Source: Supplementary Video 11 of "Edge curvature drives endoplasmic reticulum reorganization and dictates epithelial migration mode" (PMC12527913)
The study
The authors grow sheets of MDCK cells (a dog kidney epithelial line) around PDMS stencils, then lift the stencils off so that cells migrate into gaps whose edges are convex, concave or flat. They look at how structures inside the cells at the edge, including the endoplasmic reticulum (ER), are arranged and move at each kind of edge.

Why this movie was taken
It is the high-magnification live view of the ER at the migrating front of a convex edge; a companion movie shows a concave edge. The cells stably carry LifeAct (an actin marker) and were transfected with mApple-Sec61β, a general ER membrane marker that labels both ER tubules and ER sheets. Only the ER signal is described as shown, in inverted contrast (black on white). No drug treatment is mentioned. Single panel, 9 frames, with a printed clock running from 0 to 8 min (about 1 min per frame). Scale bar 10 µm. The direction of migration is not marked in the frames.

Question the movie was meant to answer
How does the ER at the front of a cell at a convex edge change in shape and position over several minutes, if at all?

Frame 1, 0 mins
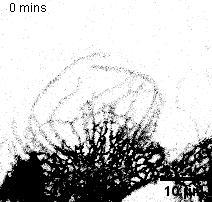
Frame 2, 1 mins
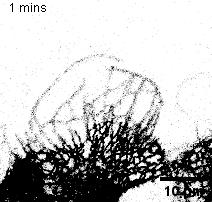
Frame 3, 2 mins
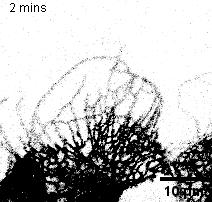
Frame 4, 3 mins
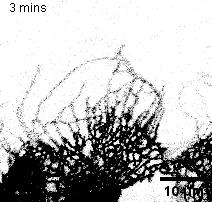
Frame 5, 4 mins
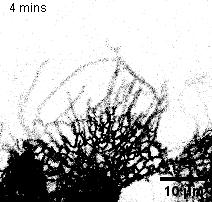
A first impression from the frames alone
The outermost ER arch draws back while the dense ER behind it advances, squeezing the sparse tubule-only zone. Seen: the arch apex and its sparse-flank side end up about 2 µm farther inward, while the dense network gains several micrometres, so the gap narrows markedly over 8 min. A single rigid movement of the ER, or stage drift, cannot move the two parts in opposite directions. Inference: two regimes act on one continuous organelle, with rearward actin flow or tubule tension pulling the arch in, while outward transport and branching fill in the network behind it. The background describes no opposing movement.

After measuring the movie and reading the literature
Edge ER slides back toward the denser network
In one crawling kidney cell, thin outer strands of the endoplasmic reticulum drift back toward the cell body while the dense network behind fills in and creeps toward them, so the gap between them shrinks even though new strands sprout beyond the old outer edge.

What cannot be settled comes first. This movie shows no actin and no fixed landmark, so the cause, the distance to the cell margin and the absolute direction of the network cannot be tested. Only the relative motion is firm, in one cell.

That motion is clear. The outer ER arch moves inward on 15 of 15 radial lines, at 0.15-0.40 µm/min, while the front of the dense network moves outward on all 15. The clear zone shrinks, for example from 13.0 to 2.7 µm on one line. Drift cannot bring two parts of one image together.

The reader's description needs correcting. The mesh itself is displaced at only about 0.17 µm/min, outward in 18 of 20 patches and still in two. The faster front advance is mostly tubules filling in, clear on both flanks but weak in the middle, and brightening exaggerates it. Speed changes gradually from arch to mesh. New tubules soon project past where the arch began, so the arch does not stay outermost.

The likely explanation is ordinary: front tubules ride rearward with actin flow while the cell body, like the neighbours' dense ER in 5 of 5 patches, moves forward. Drift could contribute to that shared forward motion, and margin retreat on the flanks is not excluded.

Support elsewhere is partial. In Video 6 over the first 20 min, 12 of 12 front patches move inward and 8 of 12 perinuclear patches outward. From 20 to 40 min the perinuclear motion is essentially zero, and later it is patchy. A coarser kymograph test found inward motion in only 6 of 18 measurements. In the concave movie 12 of 12 patches near the front move outward, though deeper patches are mixed. Video 9 was not measured.

The paper already uses this cell. Fig. 2i marks the retreating arch and the new growth, and the text describes both. I found no mention of the gap closing or the mesh filling in. The paper describes dense ER at convex edges as flowing toward the nucleus; this cell's mesh does not in the image frame, but motion relative to the nucleus or edge was not measured, so that statement is not refuted.

Actin-dependent inward ER motion and microtubule-guided outgrowth are known. What remains is a measured convergence in one cell and, briefly, part of another. Kymographs in the nucleus frame with LifeAct across the authors' seven convex cells would decide whether it is general.

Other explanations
1. Tubule tension or shortening pulls the arch in (10-15% as sole cause). For: the arch becomes straighter chords between nodes in frames 7-9. Against: inner tubules slide inward too. Not directly tested.

2. Margin retraction carries the arch (10%). Cannot be tested here: no LifeAct. Against, at the apex only: new ER lies beyond the arch's start, and Fig. 2i's dashed edge lies only a few µm beyond the arch at 0 min (it may be schematic). For: in Video 6 the margin does retract at 50-70°, so there the two are confounded.

3. Stage drift. Cannot produce the relative closing (under 5%). It could account for some or all of the uniform +0.17 µm/min shared by mesh and neighbours, so the mesh's forward motion is not secure.

4. Focus, flattening or display contrast (under 10% for the whole effect). For: the same arch brightens several-fold, so the front advance is exaggerated. Against: displacement measurements do not depend on a brightness threshold.

5. Dense ER flowing rearward, as the paper describes convex edges. Against in this cell: 18 of 20 mesh patches move outward in the image frame. For: Video 6's right side and later periods show slight inward or no motion. The nucleus and edge frames were not measured, so the paper's statement is not refuted.

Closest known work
Nearest opened: PMC12527913, the source paper. Same cell; it reports arch retraction and new outward tubules. Left as new: the measured closing of the gap, the graded speed, and fill-in of the mesh, in one cell.

PMC8472773 (opened): review. After microtubule depolymerisation, a slow actin-dependent retraction of ER toward the cell centre is seen in some cell types, citing Waterman-Storer & Salmon 1998 and Terasaki & Reese 1994. Same: actin-dependent inward ER motion. Differs: drug-treated cells. Those two primary papers are the closest leads by title; not found in the open collection, not read.

PMC7090928 (opened; abstract): ER tubules extended by growing microtubule tips. Same: outgrowth mechanism. Differs: no edge flow in what I read.

PMC9120458 (opened): wound-edge cells; ER accumulates round the nucleus while dorsal actin flows rearward. Differs: nuclear positioning.

PMC2535565 (abstract only): fast and slow zones of retrograde actin flow. Differs: actin, not ER.

PMC7759381 (abstract only): ER, microtubules and F-actin co-move in egg extract. Differs: no migrating edge.

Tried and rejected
Integer-pixel patch tracking was too coarse and gave outliers; replaced by ensemble sub-pixel correlation checked with a synthetic shift. Tracking the rear void edge failed because of speckle. Kymograph-row matching in Video 6 had steps of 0.07 µm/min and gave zero in 12 of 18 measurements; replaced by two-dimensional correlation. Arch-zone correlations at x 55 and 95, y 72-85 include outliers (-0.75 to -0.92), so arch speeds come from the radial tracks. Deep patches in Video 12 correlate poorly. Video 9 was viewed only.

Needed but not run: arch-to-margin distance and actin flow in this cell (no actin channel); drift against a fixed mark (none in view); motion in the nucleus frame; live drug tests; more convex cells.

